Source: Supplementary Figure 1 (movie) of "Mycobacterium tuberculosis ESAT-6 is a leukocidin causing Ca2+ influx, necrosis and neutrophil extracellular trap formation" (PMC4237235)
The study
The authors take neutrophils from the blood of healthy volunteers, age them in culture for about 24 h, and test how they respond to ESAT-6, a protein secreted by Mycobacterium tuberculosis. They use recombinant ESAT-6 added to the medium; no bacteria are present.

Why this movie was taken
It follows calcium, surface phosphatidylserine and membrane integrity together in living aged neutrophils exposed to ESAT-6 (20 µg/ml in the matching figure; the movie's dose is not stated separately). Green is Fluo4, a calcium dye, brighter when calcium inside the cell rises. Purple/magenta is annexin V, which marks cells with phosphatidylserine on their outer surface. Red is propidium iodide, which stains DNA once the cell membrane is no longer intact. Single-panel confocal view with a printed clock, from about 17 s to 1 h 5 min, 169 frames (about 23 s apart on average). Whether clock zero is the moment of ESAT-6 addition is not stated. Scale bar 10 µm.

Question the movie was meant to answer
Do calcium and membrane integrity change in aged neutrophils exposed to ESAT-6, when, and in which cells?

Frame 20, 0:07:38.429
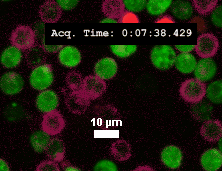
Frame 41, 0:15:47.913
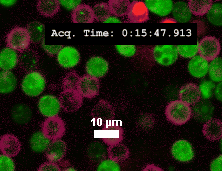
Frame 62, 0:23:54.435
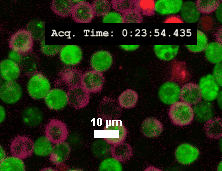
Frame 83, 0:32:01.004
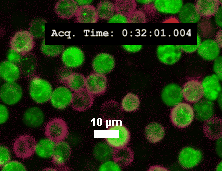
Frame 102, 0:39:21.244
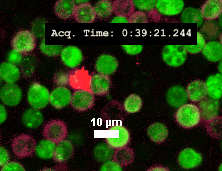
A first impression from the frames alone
Slow calcium ramp occurs mainly in neutrophils that already expose phosphatidylserine. Seen: rimmed, initially Fluo4-dim cells brighten over tens of minutes with sharp outlines and no propidium iodide, while most Fluo4-bright, annexin V-low neighbours change little. Known: calcium rise is usually placed upstream of scrambling; here exposure comes first in these cells. Inference: the apoptotic membrane itself may admit calcium, through ESAT-6 acting on an altered lipid surface, scramblase-linked conductance or failing ATP-driven pumps. Cells that start bright have less display range left, so part of the contrast could be ceiling compression.

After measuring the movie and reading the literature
Calcium climbs in some dying-marked neutrophils
After a tuberculosis protein is added, 7 of 12 tracked old neutrophils carrying the surface "dying" marker slowly fill with calcium over most of an hour, as the source paper already reports, but both of the two clean dim cells without the marker did so too.

The movie has no untreated counterpart and the dye is not ratiometric, so it cannot show that ESAT-6 or phosphatidylserine causes the calcium rise. What it can show is which cells brighten.

Neutrophils aged for a day split into cells that already expose phosphatidylserine (an annexin rim) and cells that do not. Of 12 rimmed cells that could be followed, 7 gained at least 80 grey levels of Fluo4 between about 13-16 and 51-53 minutes; none of 11 brighter annexin-low cells did. Rims stayed steady or weakened meanwhile, so these cells were not simply coming into focus. Four of the rampers stayed free of propidium iodide through frame 160, while A3 lost its Fluo4 as propidium iodide entered at frame 141. Imaging was steady after the early refocus, with no repeated frames.

Several measurements cut against strict selectivity. Five of the 12 rimmed cells barely rose, including the one with the strongest rim, and two of these took up propidium iodide anyway. Both dim cells without a rim that could be followed cleanly, D1 and D4, rose about fourfold and look sharp and rimless in close-up. Two other dim cells could not be followed. The rimmed-versus-rest difference is modest (Fisher p 0.04 at this threshold, 0.24 at a lower one; medians p 0.09), and relative rise follows starting brightness at least as well as annexin. An automatic survey found no significant link between rise and rim. Dimness is not the whole answer either, since the five flat rimmed cells were dim. Bright cells mostly end well below the display ceiling, though dye saturation remains possible.

The main finding is not new. The source paper says calcium rises in phosphatidylserine-exposed cells and not significantly in others, citing this movie. Fig. 1b plots a ramp and collapse at about 53 minutes, probably the very cell tracked here as A3, and Fig. 1c a nearly flat annexin-negative cell. The Discussion proposes phosphatidylserine as ESAT-6's partner, or poor repair. Flow cytometry with a control protein supports ESAT-6-driven necrosis, mainly in annexin-positive cells. Fig. 3 adds calpain dependence and Fig. 4 trap-like lysis. Calcium influx before rupture is also known in apoptotic macrophages.

What remains is a caveat for this one field: the annexin rim is neither necessary nor sufficient for the ramp. Brightness-matched, ratiometric imaging with and without ESAT-6 would settle it.

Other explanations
1. Spontaneous secondary necrosis of 24 h aged neutrophils, ESAT-6 adding little to calcium (about 20%). For: the paper says ageing alone gives secondary necrosis, and no untreated calcium trace is shown. Against: flow data with control protein, but these measure necrosis, not calcium.
2. Starting Fluo4 level, or an ageing state it marks, separates the cells rather than phosphatidylserine (about 25% as an important part of the contrast). For: D1 and D4; F/F0 follows starting green (rho -0.67). Against: absolute gain follows starting green weakly (rho -0.23, p 0.28), and 5 dim rimmed cells do not ramp, so dimness alone is not sufficient either.
3. Display ceiling in bright cells. Mostly rejected: 10 of 11 end at 127-182 of 255, while 4 rimmed cells end near or above 198. Fluo4 saturation inside bright cells is not excluded.
4. Refocusing or settling. Rejected for A1 and A5 because rims do not strengthen. It may add to D1 early (edge width 5.1->3.7 px by frame 100), but D1 then doubles (98->203) at constant edge width; D4's edge could not be measured before frame 140. Both look sharp and rimless in close-up.
5. Continued Fluo4-AM loading or hydrolysis (about 10%), giving a slow rise in many cells. No control tests it.

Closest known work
PMC4237235 (opened), the source paper: same movie, same finding, same selectivity claim, similar mechanisms. Left over: the rimless dim rampers, the rimmed non-rampers, and the confound with starting brightness. It cites earlier work (its ref. 24, not opened) on calcium influx and calpain in secondary necrosis of phosphatidylserine-exposed neutrophils.
PMC13631255 (opened in part): sustained Fluo-4 rise in apoptotic macrophages through T-type calcium channels; same order (apoptosis, calcium, rupture), different cell, no ESAT-6, and influx there delays rupture.
PMC6817590 (search opening only): calcium, calpain and PAD4 in neutrophil traps; annexin sorting not seen in the opening.
PMC8931374 (search opening only): ESAT-6 membranolytic activity; mechanism only.

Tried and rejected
Repeated frames, gain drift and display saturation do not explain the ramps. Refocusing was checked with edge width and rim signal. Not counted: A7 (covered by the scale bar), A15 and A16 (enter the plane late), A18 (track lost), B10 (enters late), B12 (partly rimmed, beside annexin-bright debris), D2 (overrun by neighbours), D3 (weak rim, drifts out of focus). The automatic survey has duplicate and mixed spots and is only a rough check. Cell choice and the ramp threshold were mine and not blind; at a threshold of 60 the group difference is not significant.

